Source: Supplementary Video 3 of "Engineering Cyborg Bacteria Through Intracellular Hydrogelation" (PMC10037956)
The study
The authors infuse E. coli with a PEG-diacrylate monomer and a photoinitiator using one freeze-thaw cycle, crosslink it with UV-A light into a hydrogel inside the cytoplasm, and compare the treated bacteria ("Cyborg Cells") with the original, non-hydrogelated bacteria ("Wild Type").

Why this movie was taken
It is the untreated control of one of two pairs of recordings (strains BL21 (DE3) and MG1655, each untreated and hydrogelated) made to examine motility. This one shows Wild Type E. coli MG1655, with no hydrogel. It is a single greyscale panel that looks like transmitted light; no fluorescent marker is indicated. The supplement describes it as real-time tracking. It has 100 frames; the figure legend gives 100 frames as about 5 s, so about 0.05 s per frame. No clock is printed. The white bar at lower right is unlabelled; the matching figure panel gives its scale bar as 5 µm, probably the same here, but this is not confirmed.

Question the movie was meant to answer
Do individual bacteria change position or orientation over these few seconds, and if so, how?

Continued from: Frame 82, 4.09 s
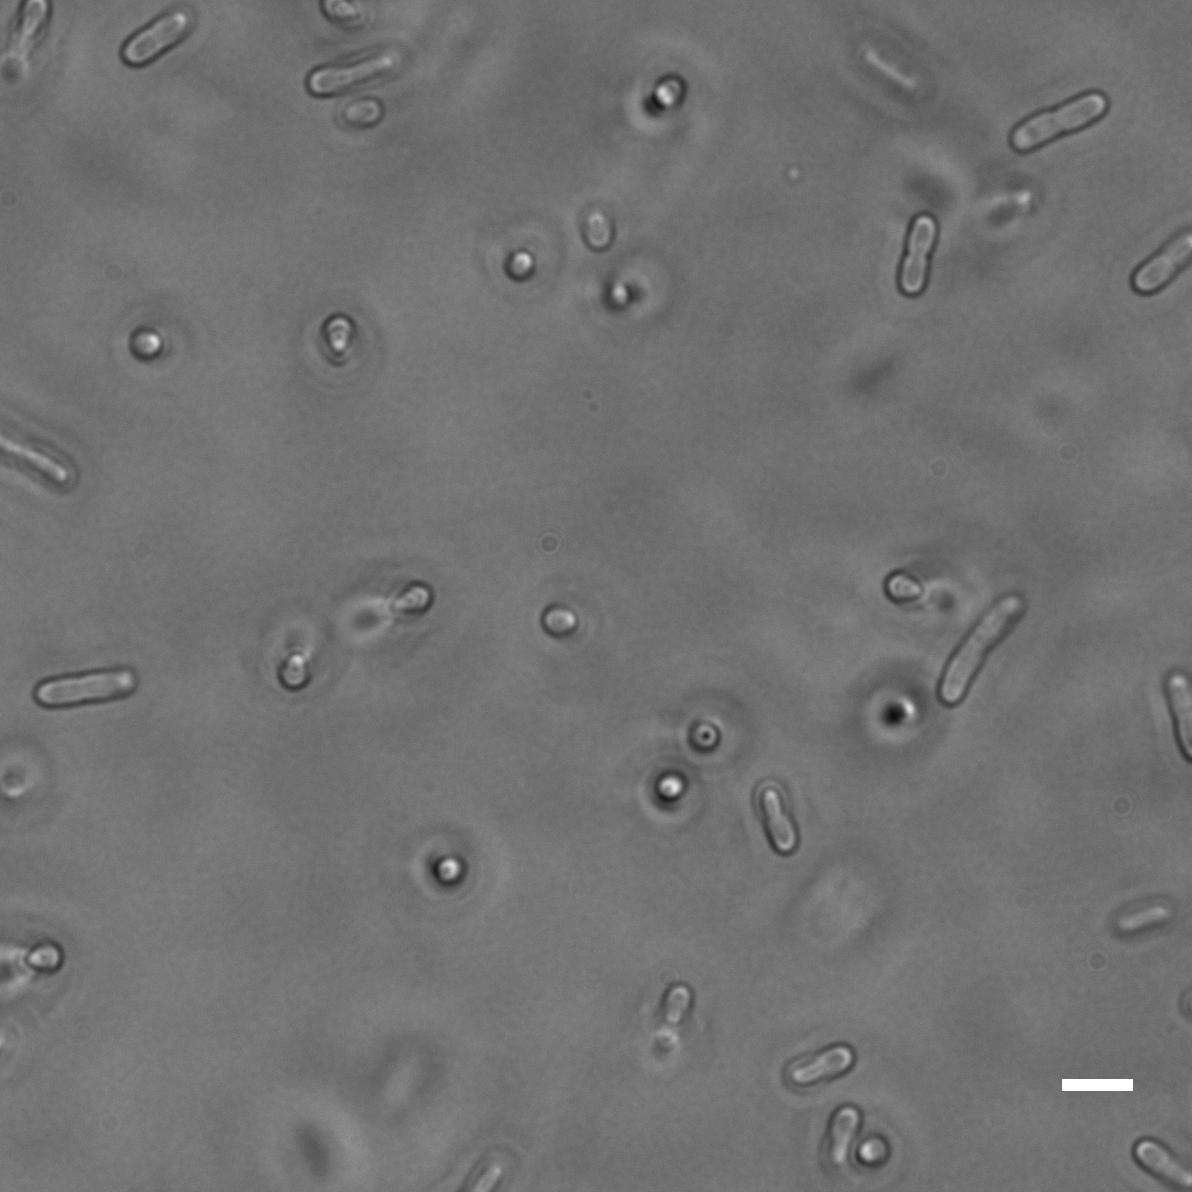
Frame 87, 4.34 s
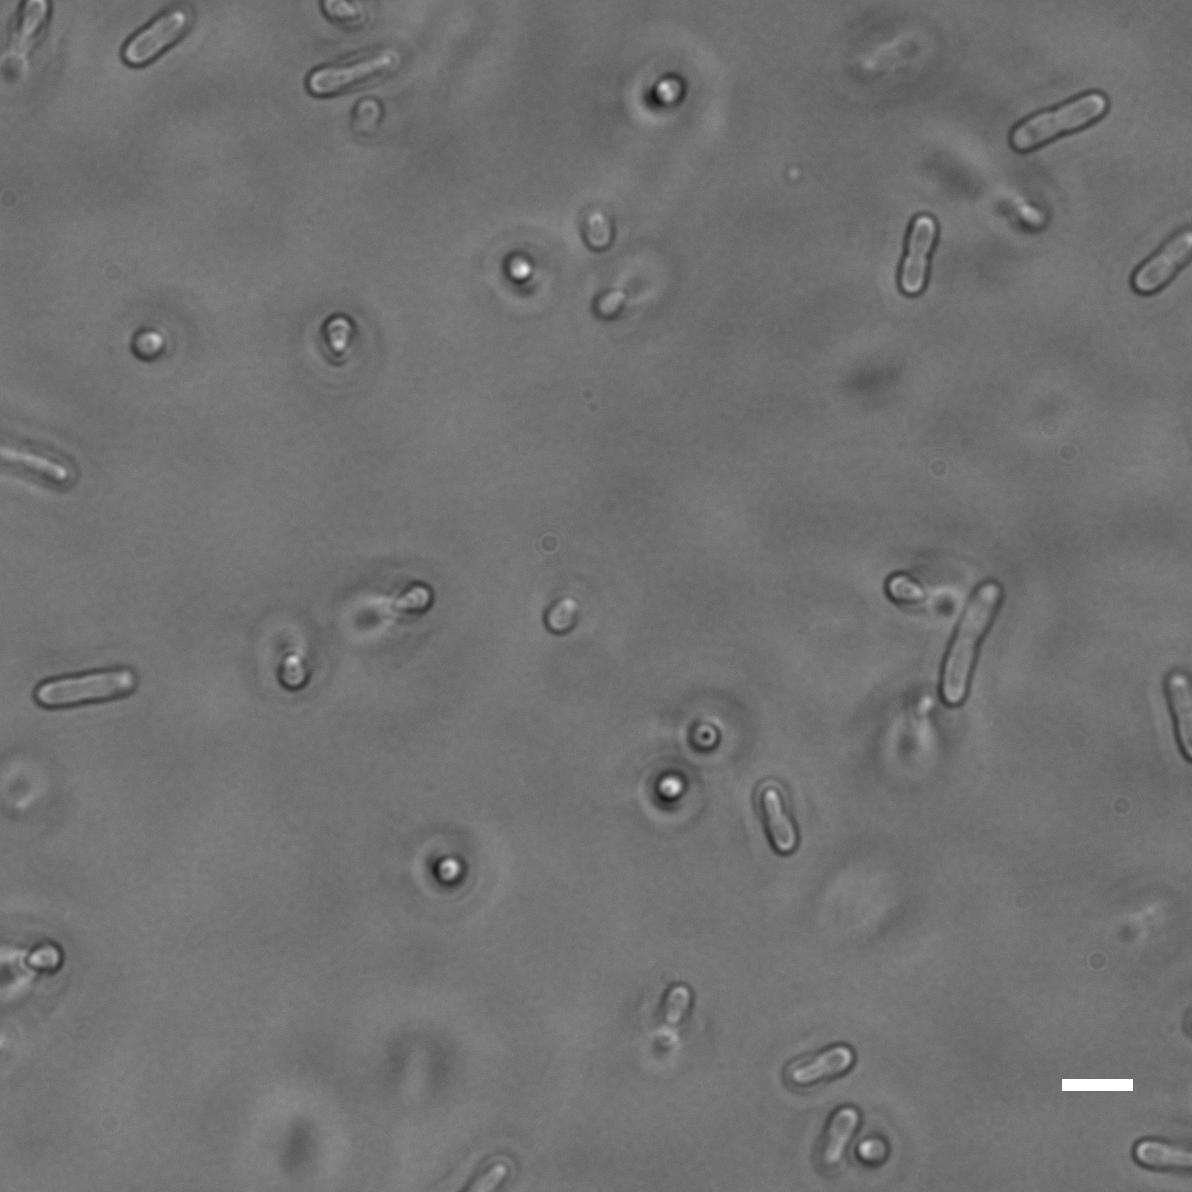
The long rod at right pivots about 12–15° around its nearly fixed lower pole, mostly before 4.24 s, sweeping its free end about 0.7 µm. Brownian rotation of a rod about 3 µm long around one end would typically give 4–6° in that time, so the swing is larger than usual. The free end loses some sharpness at 4.14 s, which suggests that it lifts from the glass and so turns more freely. Flagellar drive is possible but not shown; attachment at one pole plainly leaves the body free to swing.

The rod near the top turns some 50–60° through level as it defocuses, again without travelling. The small lower-right cell does not repeat its earlier fast swing but tips out of focus, which fits thermal tilting.

Dark cells left of the constricted rod and beside the long rod tip from compact spots into tilted bodies. The lower-right rod swings about 30° back toward level around its pole. Most other flat rods stay still; no in-focus cell runs.

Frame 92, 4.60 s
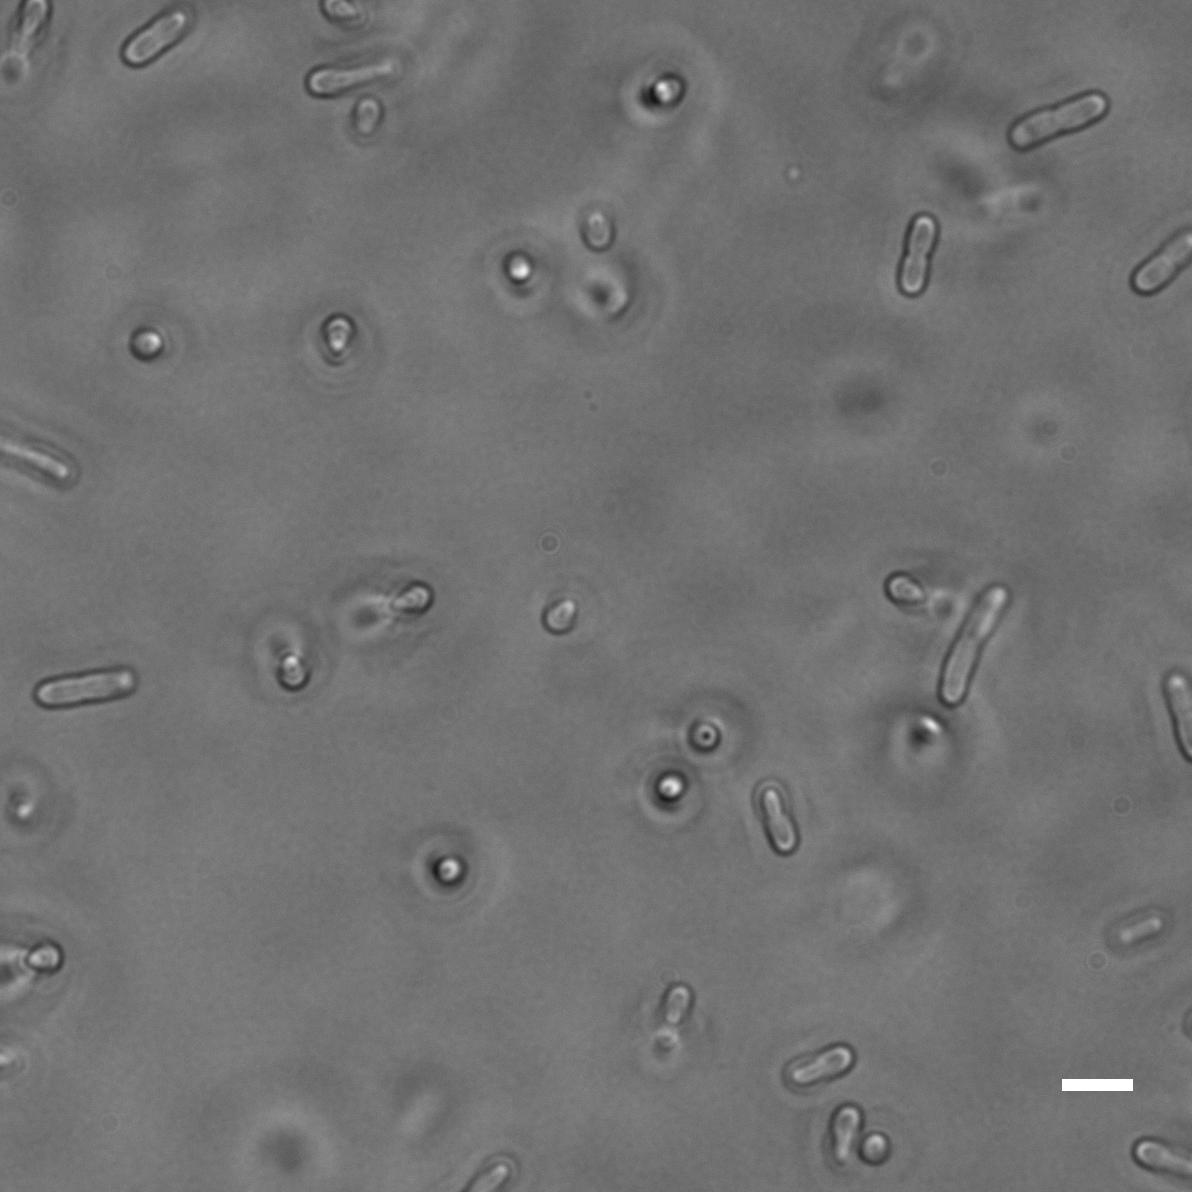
The cells that turned fastest earlier now move at ordinary rates, so thermal rocking, partly in depth, explains most of the motion. The long rod at right turns only about 5–6° around its lower pole, close to Brownian expectation, and its free end briefly loses focus near 4.55 s. Its body can therefore still lift from the glass although it had settled flat.

The two dark cells that had tipped into view reverse. The one left of the constricted rod is nearly end-on by 4.39 s and then defocuses, and the one beside the long rod becomes a compact spot by 4.55 s. The small lower-right cell levels back into focus after 4.49 s within about half a micrometre of its place. The rod near the top turns roughly 30°, too blurred to separate from tipping.

Polar attachment still permits swings: the rod beside the bottom end-on cell turns about 15°, and the upper-left rod lifts its free end. Most other flat rods stay still; no in-focus cell runs.

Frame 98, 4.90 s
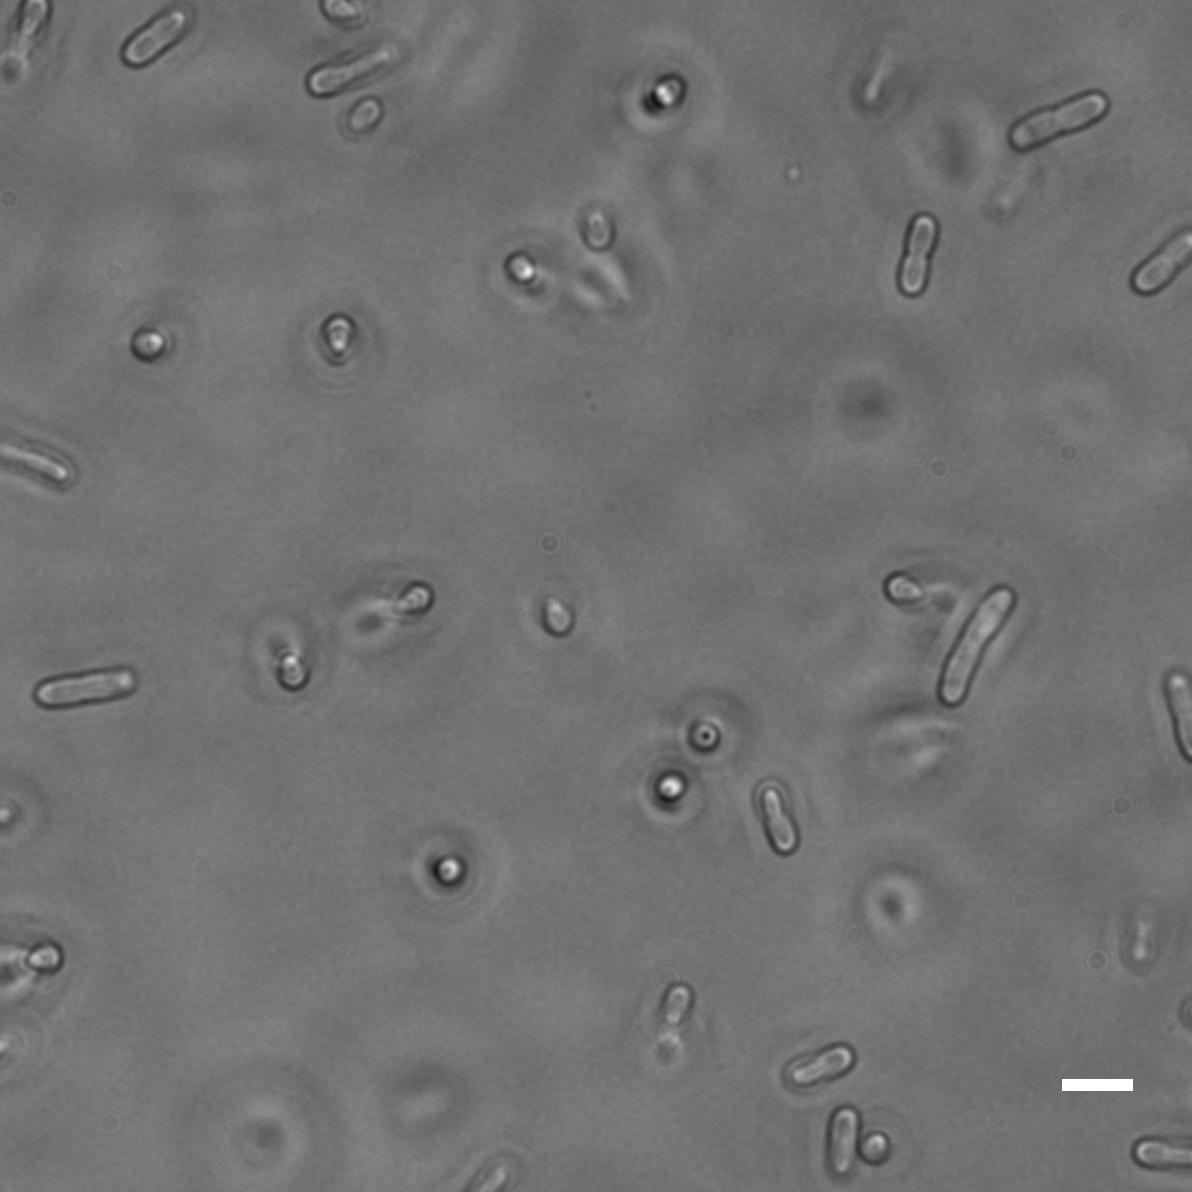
The small lower-right cell again turns abruptly. It swings about 40–50° toward upright, mostly between 4.65 and 4.75 s, with its centre shifting under half a micrometre, and then dims. Brownian rotation would typically turn a rod about 2 µm long by some 14° in that time, but the cell goes in and out of focus during the swing, so tilt exaggerates it. Two such swings keep intermittent flagellar torque possible in this one cell without showing it. The cell right of the constricted rod rocks near level until 4.75 s, then turns roughly 50°, but it is too blurred to exclude tipping.

The dark cell left of the constricted rod opens from a compact spot into a tilted body at 4.75 s, as expected from tipping. Among polarly attached cells, the upper-left rod pivots about 15° as its free end comes into focus, and the lower-right rod swings about 15–20° toward level. Most other flat rods stay still.

Across nearly 5 s, untreated cells visibly change orientation far more than position, and no in-focus cell runs. Attachment means that stillness does not show inactive motors.

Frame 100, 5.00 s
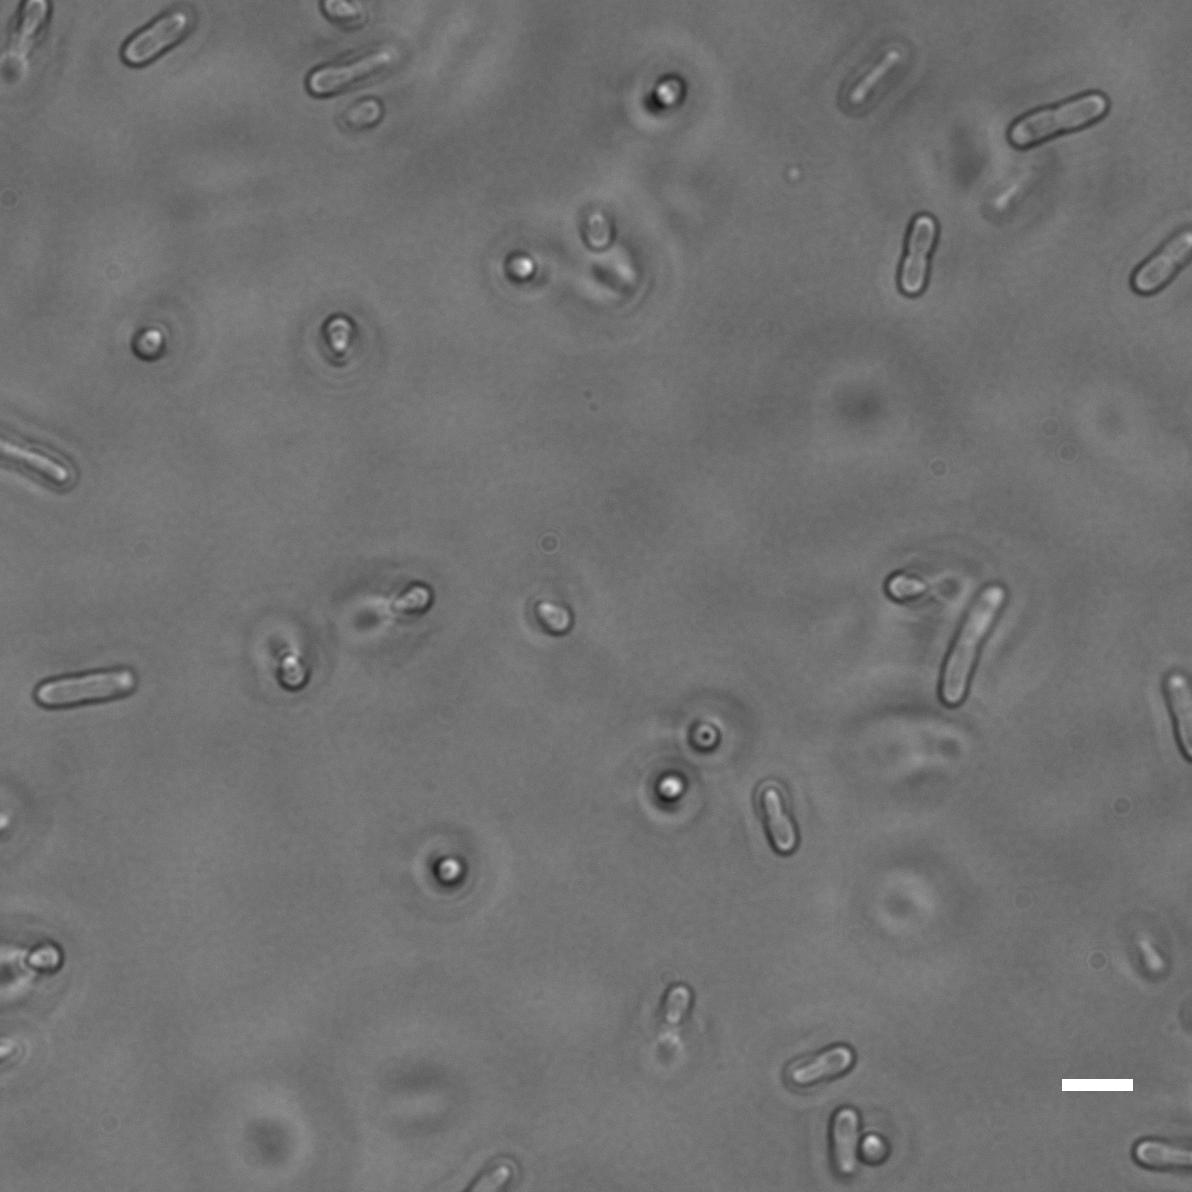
The loose cells end the recording as they began it, turning and tipping without travelling. The rod near the top levels into focus and turns roughly 20°, with its centre nearly in place; about 12° is typical for Brownian rotation over 0.1 s, so this is ordinary. The small lower-right cell stays near upright until 4.95 s, then swings some 30° and shifts about half a micrometre. Its short, tilted body could exaggerate the turn.

Polar attachment still leaves bodies free: the mid-field cell leans over in a new direction about its base, mostly after 4.95 s, while the long rod at right pivots only about 4–5°, close to thermal expectation. Most other flat rods stay still.

Over 5 s, these untreated cells change orientation readily but show no clear run in focus. Taken as rods 2–3 µm long, the free cells turn and drift about as much as Brownian motion predicts, so flagellar activity is possible in a few cells but not needed to explain what they do.

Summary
These untreated E. coli have stiff walls, fluid cytoplasm and possibly flagella, which are too thin to see here. Their movement depends on attachment to the glass and thermal agitation, with no clear sign of flagellar drive. Most flat rods, including the constricted upright one, hold still for 5 s, probably bound along their length. Other cells appear bound at one pole and sweep or tip around it, such as the short mid-field cell. Loose cells rotate and tip in and out of focus. If the rods have the usual E. coli width of 0.7–1 µm (PMC5435708), the bar is nearer 2 µm than 5 µm and the rods are 2–3 µm long. The rod near the top then turns about 10° per 0.05 s frame and drifts about 1 µm in 1 s (root mean square), as expected for Brownian motion, and successive turns are uncorrelated. Its turning corresponds to roughly 0.3–0.5 rad²/s, about a tenth of the 3.5 rad²/s that describes active E. coli tumbles (PMC3329434). The small lower-right cell makes two faster swings, near 3.95 and 4.7 s, but tilt exaggerates them. No in-focus cell makes a clear run.

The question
Yes, individuals change orientation, and some change position, by amounts that thermal motion can supply. Flat rods barely move between 0.00 and 5.00 s, polar-bound cells pivot, and loose cells turn and tip. The rod near the top ends about 2.2 µm from its start and the blurred cell right of the constricted rod about 2.5 µm away, in different directions; diffusion would typically give about 2.5 µm. The paper's hydrogelated MG1655 recording has loose rods that turn 10–13° per frame, compared with 10–14° for two short loose rods here. A loose rod in the BL21(DE3) recording turns 27° in 0.1 s although B strains lack flagellar biosynthesis genes (PMC3446290). Such turns therefore do not identify flagella. Weak propulsion is not excluded; sustained swimming in focus is absent. The conclusion depends on the bar: at 5 µm the cells would be 2 µm wide and would be moving too much for Brownian motion.

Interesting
The long rod at right seems to land during the movie. Its lower pole shifts about 1 µm between 1.62 and 2.27 s, then stays nearly fixed; its far end settles into focus between about 3.2 and 3.7 s, and still lifts briefly near 4.55 s. This could be adhesion that starts at one pole and then extends along the cell; confidence is moderate. Three-dimensional tracking or evanescent-field imaging of labelled cells could test it.

Several cells stand nearly upright or pivot at one pole while others lie immobile. Adhesive contacts may differ in position or number. I am fairly sure of the two behaviours, not the molecules. Compare adhesin mutants, such as ΔfimA, on bare and passivated glass.

No untreated cell swims in focus, although K-12 MG1655 expresses motility genes in other work (PMC3446290). Growth conditions, handling that shears flagella or attachment could each explain this; the movie cannot say which. It also means that this recording gives the gelled cells little swimming to be compared with. Labelled flagella, freshly grown cells in motility buffer and ΔmotA or ΔfliC cells would test it, and CCCP should leave the motion unchanged if it is thermal.

